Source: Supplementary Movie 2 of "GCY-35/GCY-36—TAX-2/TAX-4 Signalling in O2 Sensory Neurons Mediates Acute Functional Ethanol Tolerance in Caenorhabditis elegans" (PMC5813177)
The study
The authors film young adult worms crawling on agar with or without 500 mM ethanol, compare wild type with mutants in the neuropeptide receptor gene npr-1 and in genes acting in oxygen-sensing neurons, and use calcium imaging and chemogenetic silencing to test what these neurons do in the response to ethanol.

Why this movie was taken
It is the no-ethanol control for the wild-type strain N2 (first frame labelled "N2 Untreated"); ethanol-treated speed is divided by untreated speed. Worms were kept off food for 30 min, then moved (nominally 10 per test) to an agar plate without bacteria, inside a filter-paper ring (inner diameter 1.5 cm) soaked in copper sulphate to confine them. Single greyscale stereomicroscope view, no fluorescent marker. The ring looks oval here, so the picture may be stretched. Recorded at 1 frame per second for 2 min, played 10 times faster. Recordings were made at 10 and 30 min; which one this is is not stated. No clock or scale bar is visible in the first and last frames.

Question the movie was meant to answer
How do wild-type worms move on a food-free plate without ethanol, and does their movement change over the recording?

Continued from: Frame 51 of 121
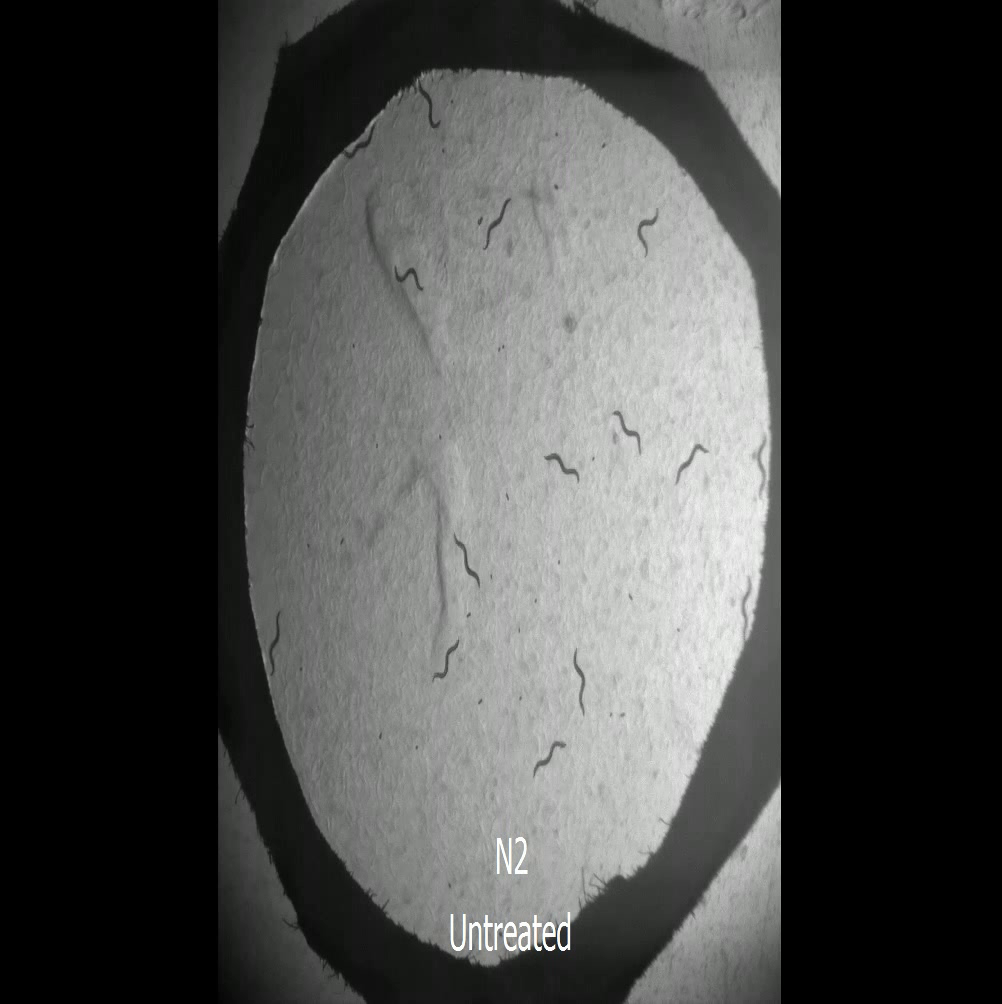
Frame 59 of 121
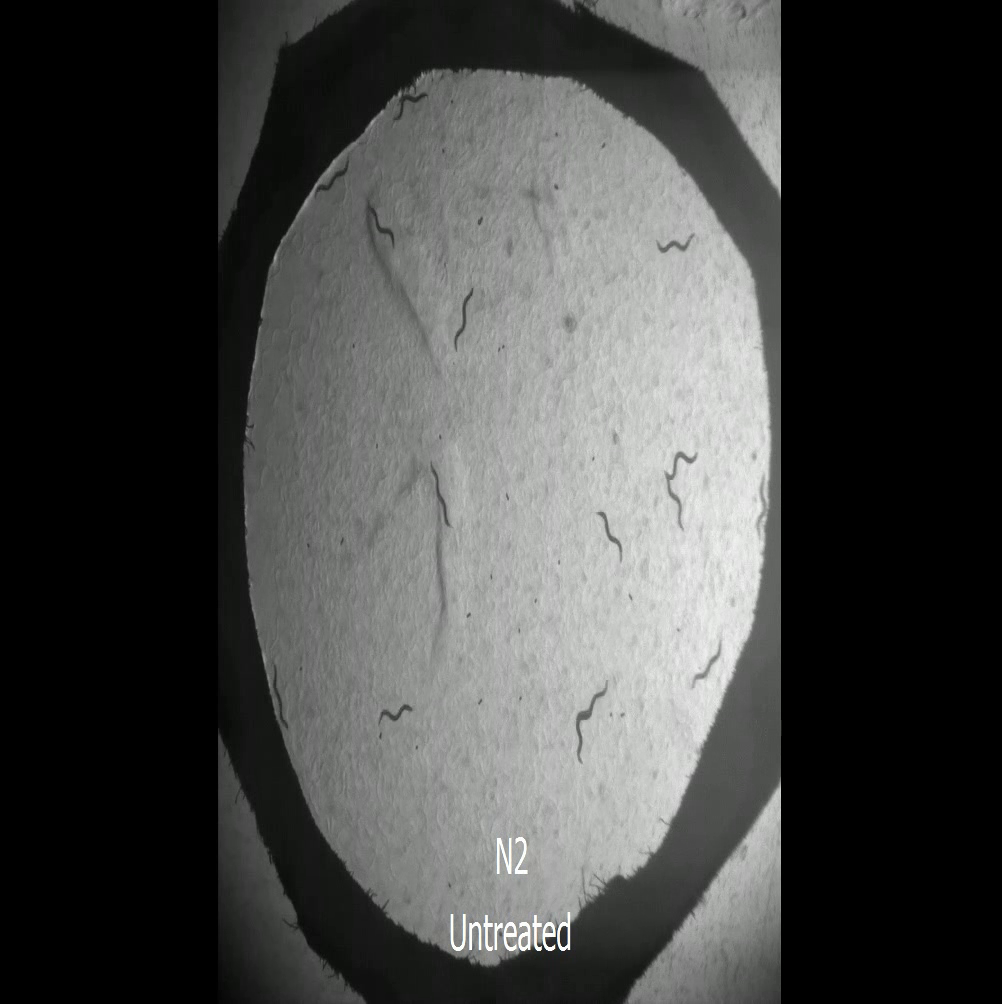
Reorientation circuits now complete two turns in the upper part of the arena while most worms stay in forward drive. The worm that had left the copper folds into a tight hairpin. Its rim-facing end curls round and leads out on a new course, so that end is probably the head and the earlier slide was backward. The inner worm that had reversed makes a more open hook: the end that led before its reversal swings round and pulls the body onto a steeply different heading. Both turns take about three to four seconds. In other work, reversals often pass into turns begun by a deep ventral head bend, for which RIV and SMD motor neurons are implicated (PMC3614513); only the first fold here is deep enough to call omega-type.

One mid-arena worm runs forward, then slides back along its path, its trailing end meeting a neighbour's rear. No contact is visible beforehand, so an internal switch toward AVA-led backward drive is likely. By contrast, two worms crossing lower down keep moving past each other despite flank contact.

At the copper, one worm curves its front end inward and leaves without visible backing, while the upper-rim worm bends round to follow the edge. Open-field runners still make roughly 0.2 mm/s despite one repeated frame, so baseline speed holds near mid-recording.

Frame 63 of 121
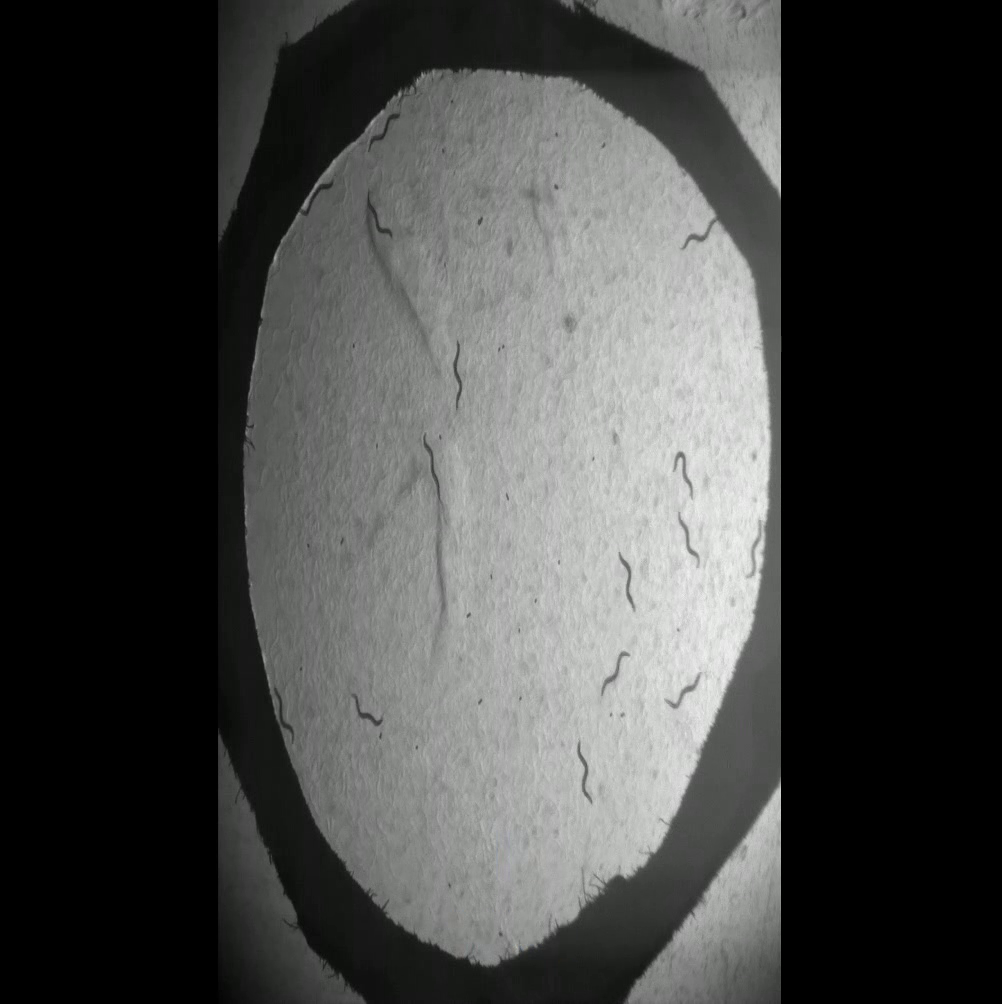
A reorientation circuit takes over in one worm while its neighbours keep running forward. In the mid-arena pair whose rear ends had met, one worm crawls away while the other folds into a tight hairpin, then opens into a hook as its body follows the bend back almost antiparallel. This resembles an omega turn completing the earlier backward slide. From other work, AVA-led reversals often pass into ventral turns driven by RIV and SMDV; contact with the neighbour may have contributed, though internal switching is equally possible.

The lower crossing pair separates in opposite directions without retreat, again showing that flank contact need not interrupt forward drive.

Open-field runners still make about 0.2 mm/s, but two worms on the less crowded side advance more slowly, so drive varies between individuals. Several worms follow the copper edge. Another has just brought one end to it, too recently to show avoidance. Halfway through, baseline locomotion shows no overall decline.

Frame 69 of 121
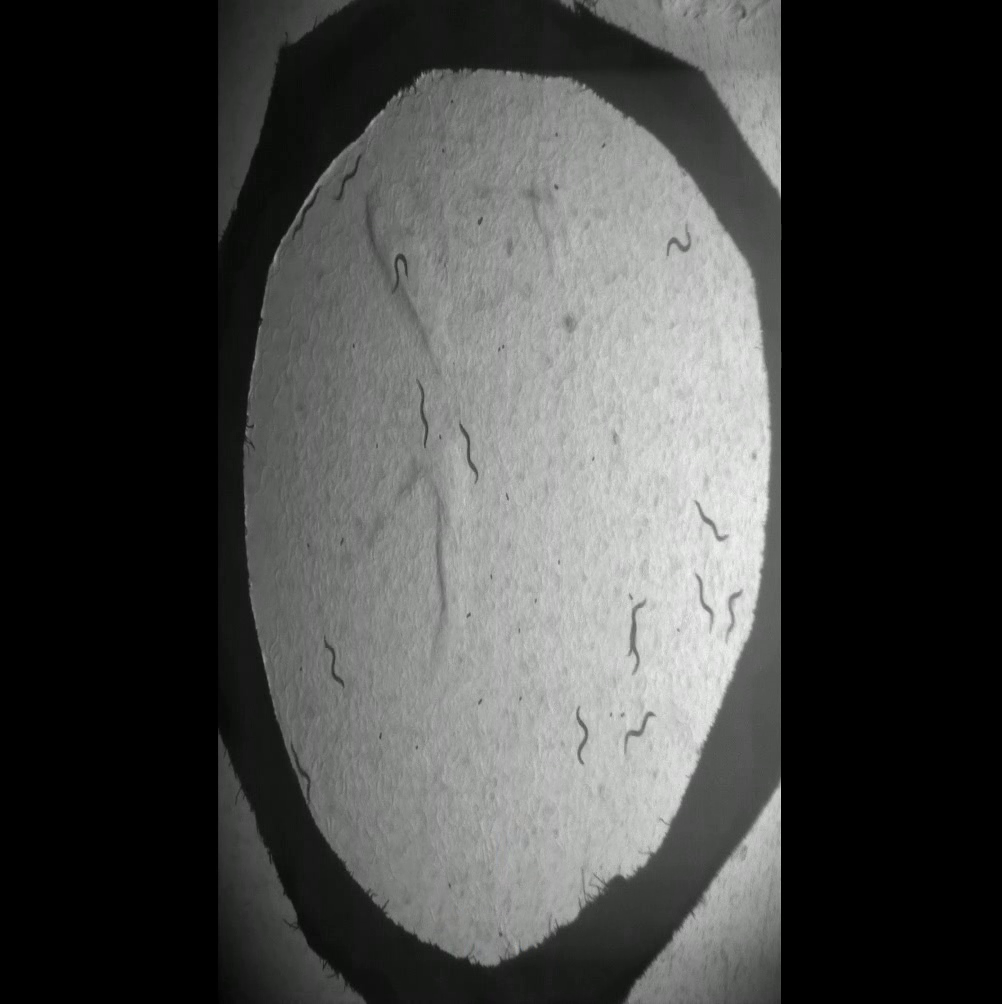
Forward drive withstands even a near head-on meeting. Two worms on the crowded side meet end to end, deflect slightly, then slide antiparallel along each other for almost a body length, neither visibly backing. Nose-touch input from ASH, FLP or OLQ, if engaged, probably adjusts head bending without recruiting AVA strongly enough to reverse them.

Copper has a stronger effect: the worm that had just reached the barrier stays for about three seconds, slides back, then bends deeply. This fits ASH-driven reversal leading into a turn, although fibre touch remains possible.

Reversal also occurs without contact. The lowest worm advances briefly, then retraces most of a body length, probably through an internal command switch, though its head is unresolved. A worm in the upper interior does the same: it slides back along its incoming path by about a body length in four seconds, then its former front end folds over into a hairpin. Long reversals in other work often end in such omega turns (PMC3614513), so this pair of events looks like one motor sequence. The earlier hairpin worm straightens and runs off. Other open-field runners remain near 0.2 mm/s, despite one repeated frame.

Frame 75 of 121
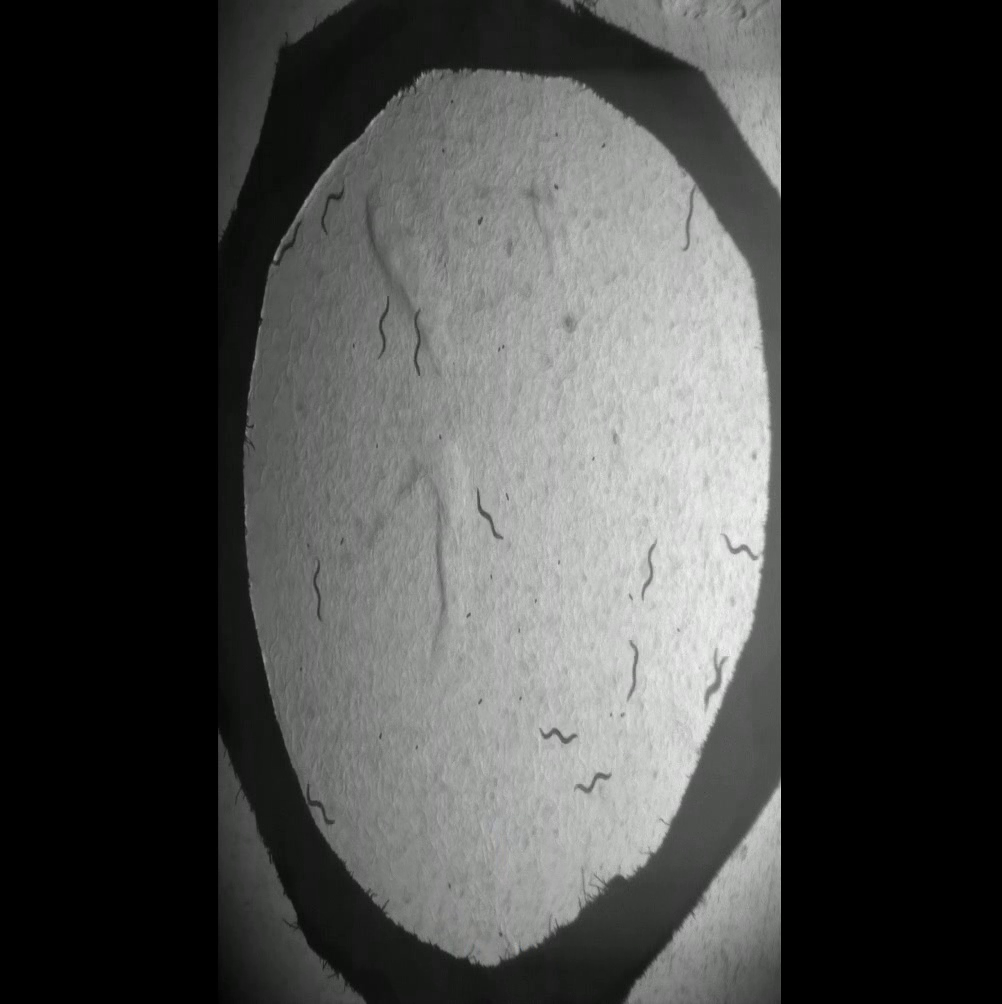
The lowest worm's reorientation circuit now completes what its reversal began. Its body bends into a C, folds into a hairpin, and within about five seconds opens onto a heading roughly perpendicular to its old one. Reversal followed by a deep turn in the open arena, with no contact seen, fits AVA-led backing passing to RIV and SMDV, as known from other work. The earlier upper hairpin likewise unfolds and runs off.

The head-on pair slides apart, each keeping its course, which confirms that contact did not recruit reversal. Two crowded-side worms converge and crawl side by side along the copper edge; the rim probably funnels both, so this need not be social attraction. Near them, another worm's leading end has just reached the barrier, too recently to judge avoidance.

Copper repulsion looks transient: the deeply bent upper worm straightens and one end is back near the rim. Open-field runners still make about 0.2 mm/s despite two repeated frames, so baseline drive holds.

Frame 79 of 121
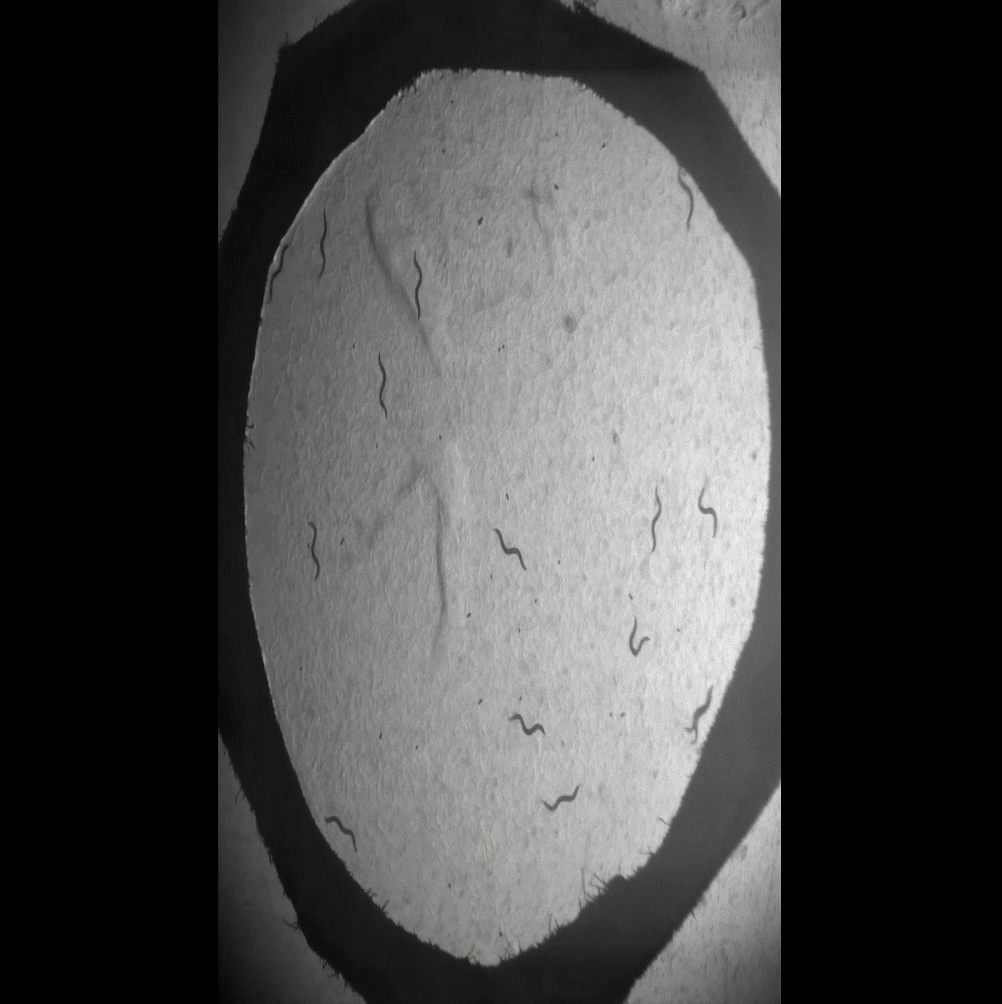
A second open-field worm on the crowded side now seems to switch command state. It slides along its axis for about two seconds, covering roughly half a body length, then stops as the opposite end curls into a tight hook. A turn is normally led by the head, so the slide was probably a reversal. No contact is visible, which favours an internally generated AVA-led episode passing to RIV and SMDV.

The worm that had just met the barrier gives a clearer copper response. It draws away within a second, inner end first, and keeps withdrawing along a curved path, consistent with ASH-driven backing, though fibre touch could contribute. The response is still graded: the upper worm nearest the interior straightens and leaves the rim, while one on the opposite side slows and bends as its leading end reaches it.

The rim pair travels on together, then their front ends fork, suggesting independent head steering. Open-field runners still make about 0.2 mm/s, so baseline drive holds.

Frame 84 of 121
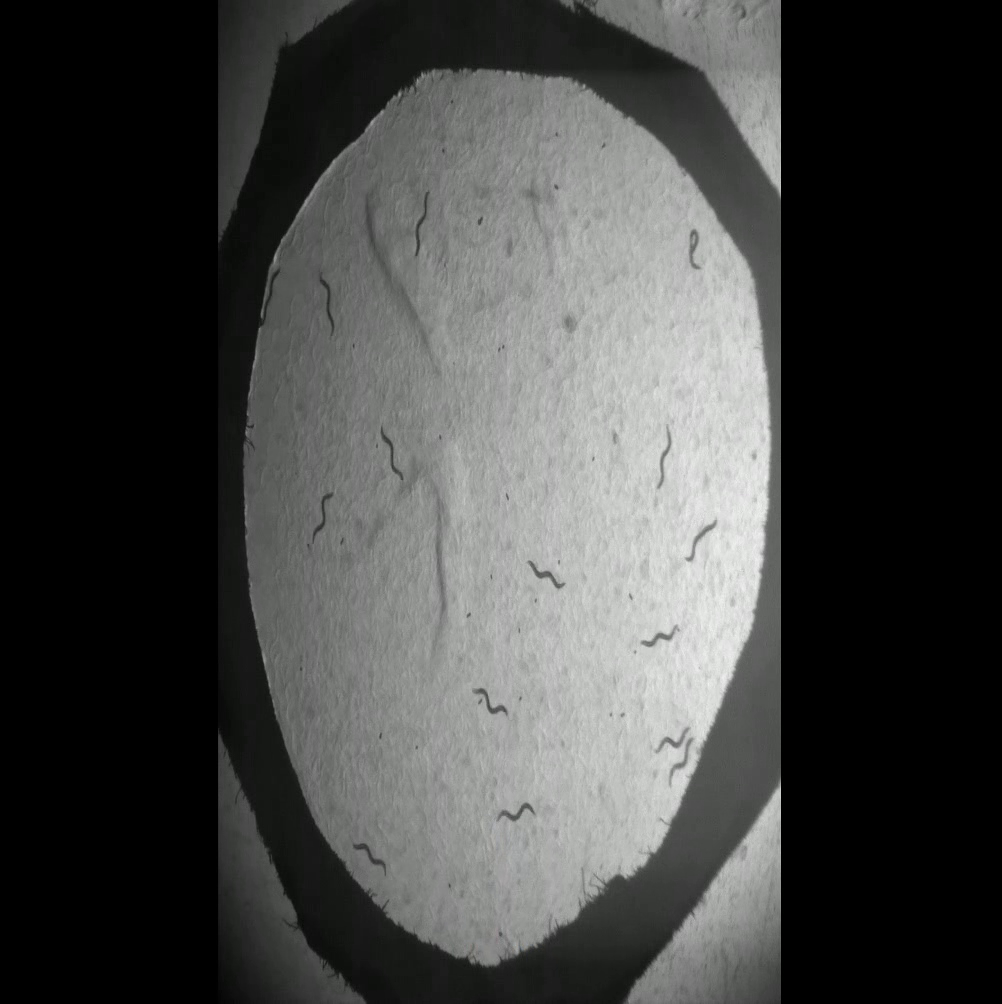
Three worms are now in the turn phase of escape or reorientation, and their bends support the reversal readings. The hooked open-field worm leaves with its curled end in front, its body following through the bend onto a new heading within about three seconds. That end is therefore probably the head, and the earlier slide was backward. The worm that had withdrawn from copper on the crowded side folds, then straightens and crawls off with its opposite end leading. The upper worm on that side backs away from the rim by most of a body length in about three seconds, then coils its rim-facing end into a closed loop. This sequence fits ASH recruiting AVA, followed by RIV and SMD driving an omega turn, and long reversals favour such turns in other work (PMC3614513), though fibre touch could contribute.

The rim pair slows and diverges, one worm steering inward, which argues against sustained social attraction. Most open-field runners still make about 0.2 mm/s, although one opposite them curves and covers only about half that distance, so baseline drive is steady overall but varies between individuals.

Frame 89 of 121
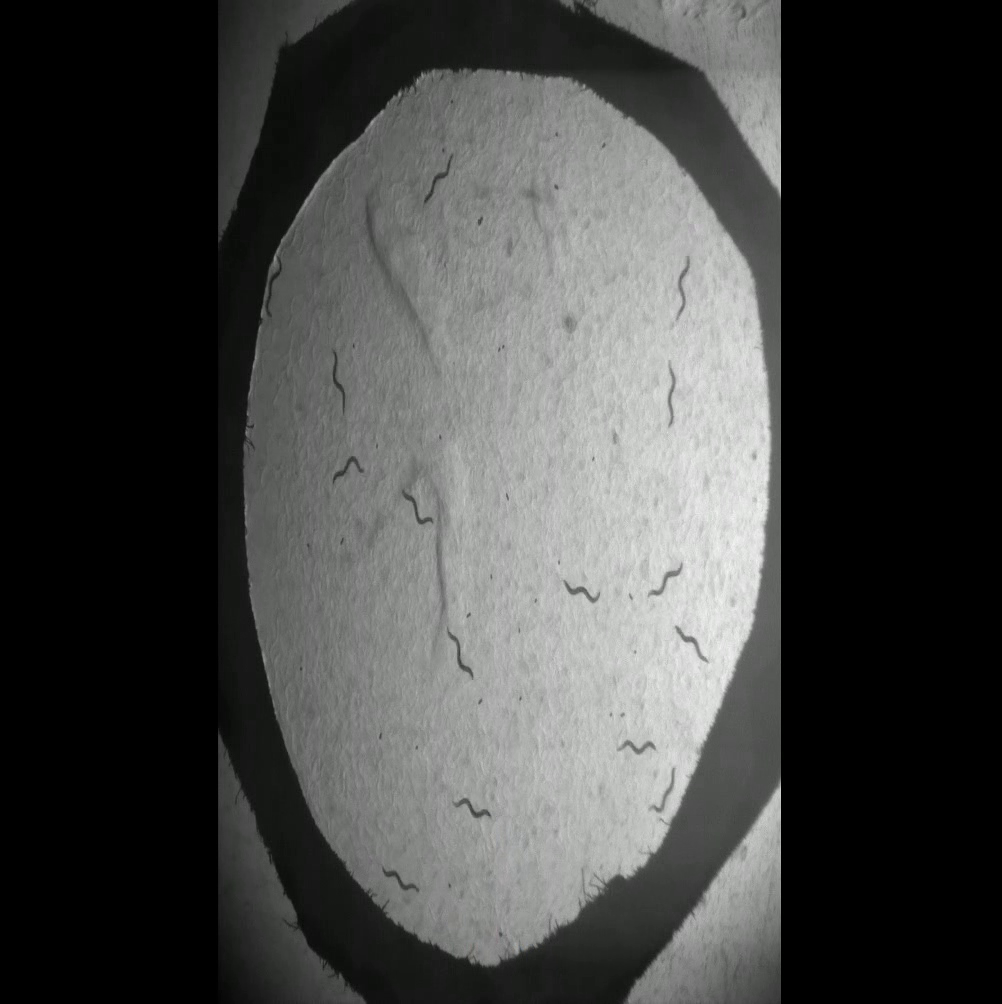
Forward drive regains the one worm still in the turn phase, which supports reading its coil as the end of an avoidance sequence. The upper worm that had backed from copper and looped opens the loop within about three seconds. Its body follows through the bend, and it then crawls along a path roughly parallel to the rim. In other work, such a switch reflects forward command neurons such as AVB regaining control after AVA-led backing, while head and neck motor neurons release the deep bend.

No new clear reversal or tight coil appears. Two mid-arena worms redirect by steering alone: each bends its front end and the body follows, one turning toward the copper. The rim pair parts completely, one worm crossing inward and the other following the edge, which further weakens the case for social attraction.

The worm at the opposite rim barely advances, perhaps held by copper or the fibres. Most open-field runners still make about 0.2 mm/s, despite one repeated frame, so baseline speed is holding about three-quarters through.

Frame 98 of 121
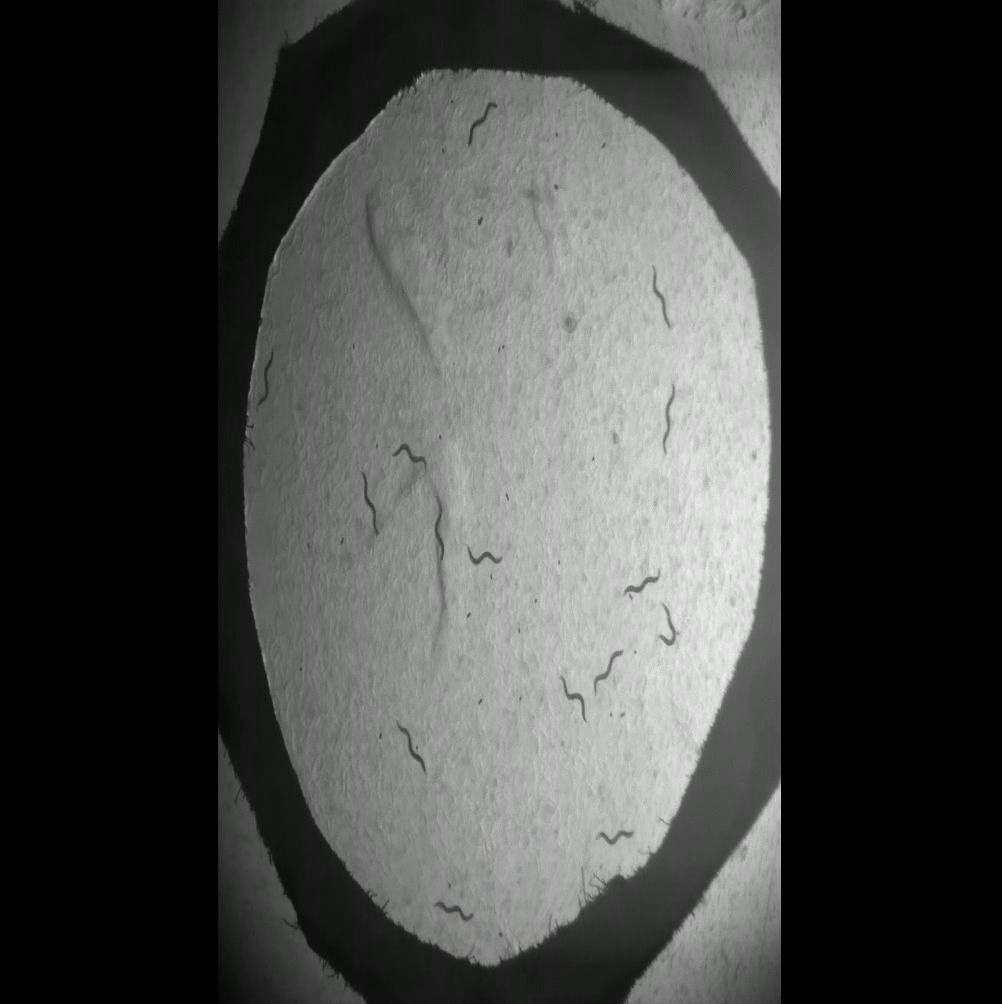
The forward motor circuit drives 14 of the 15 worms through this interval, and several encounters fail to divert it. Two worms near one side rim meet end to end, overlap side by side for two to three seconds and separate, apparently by sliding past each other. Two pairs on the less crowded side also brush and continue, so brief touch again seems too weak to recruit AVA-led backing.

The exception probably switches command state. A worm nearing the crowded rim advances, withdraws inner end first, then curls into a hook with its outer end swinging up along a new heading. This resembles a short reversal leading into a turn. It had not visibly reached the paper, so touch of the fibres is unlikely; copper diffused into the agar could have activated ASH, or the switch was spontaneous.

The worm that had stalled at the opposite rim now crawls steadily along it. Allowing for picture stretch, runners cover about 0.17–0.25 mm/s, so baseline drive shows no late decline.

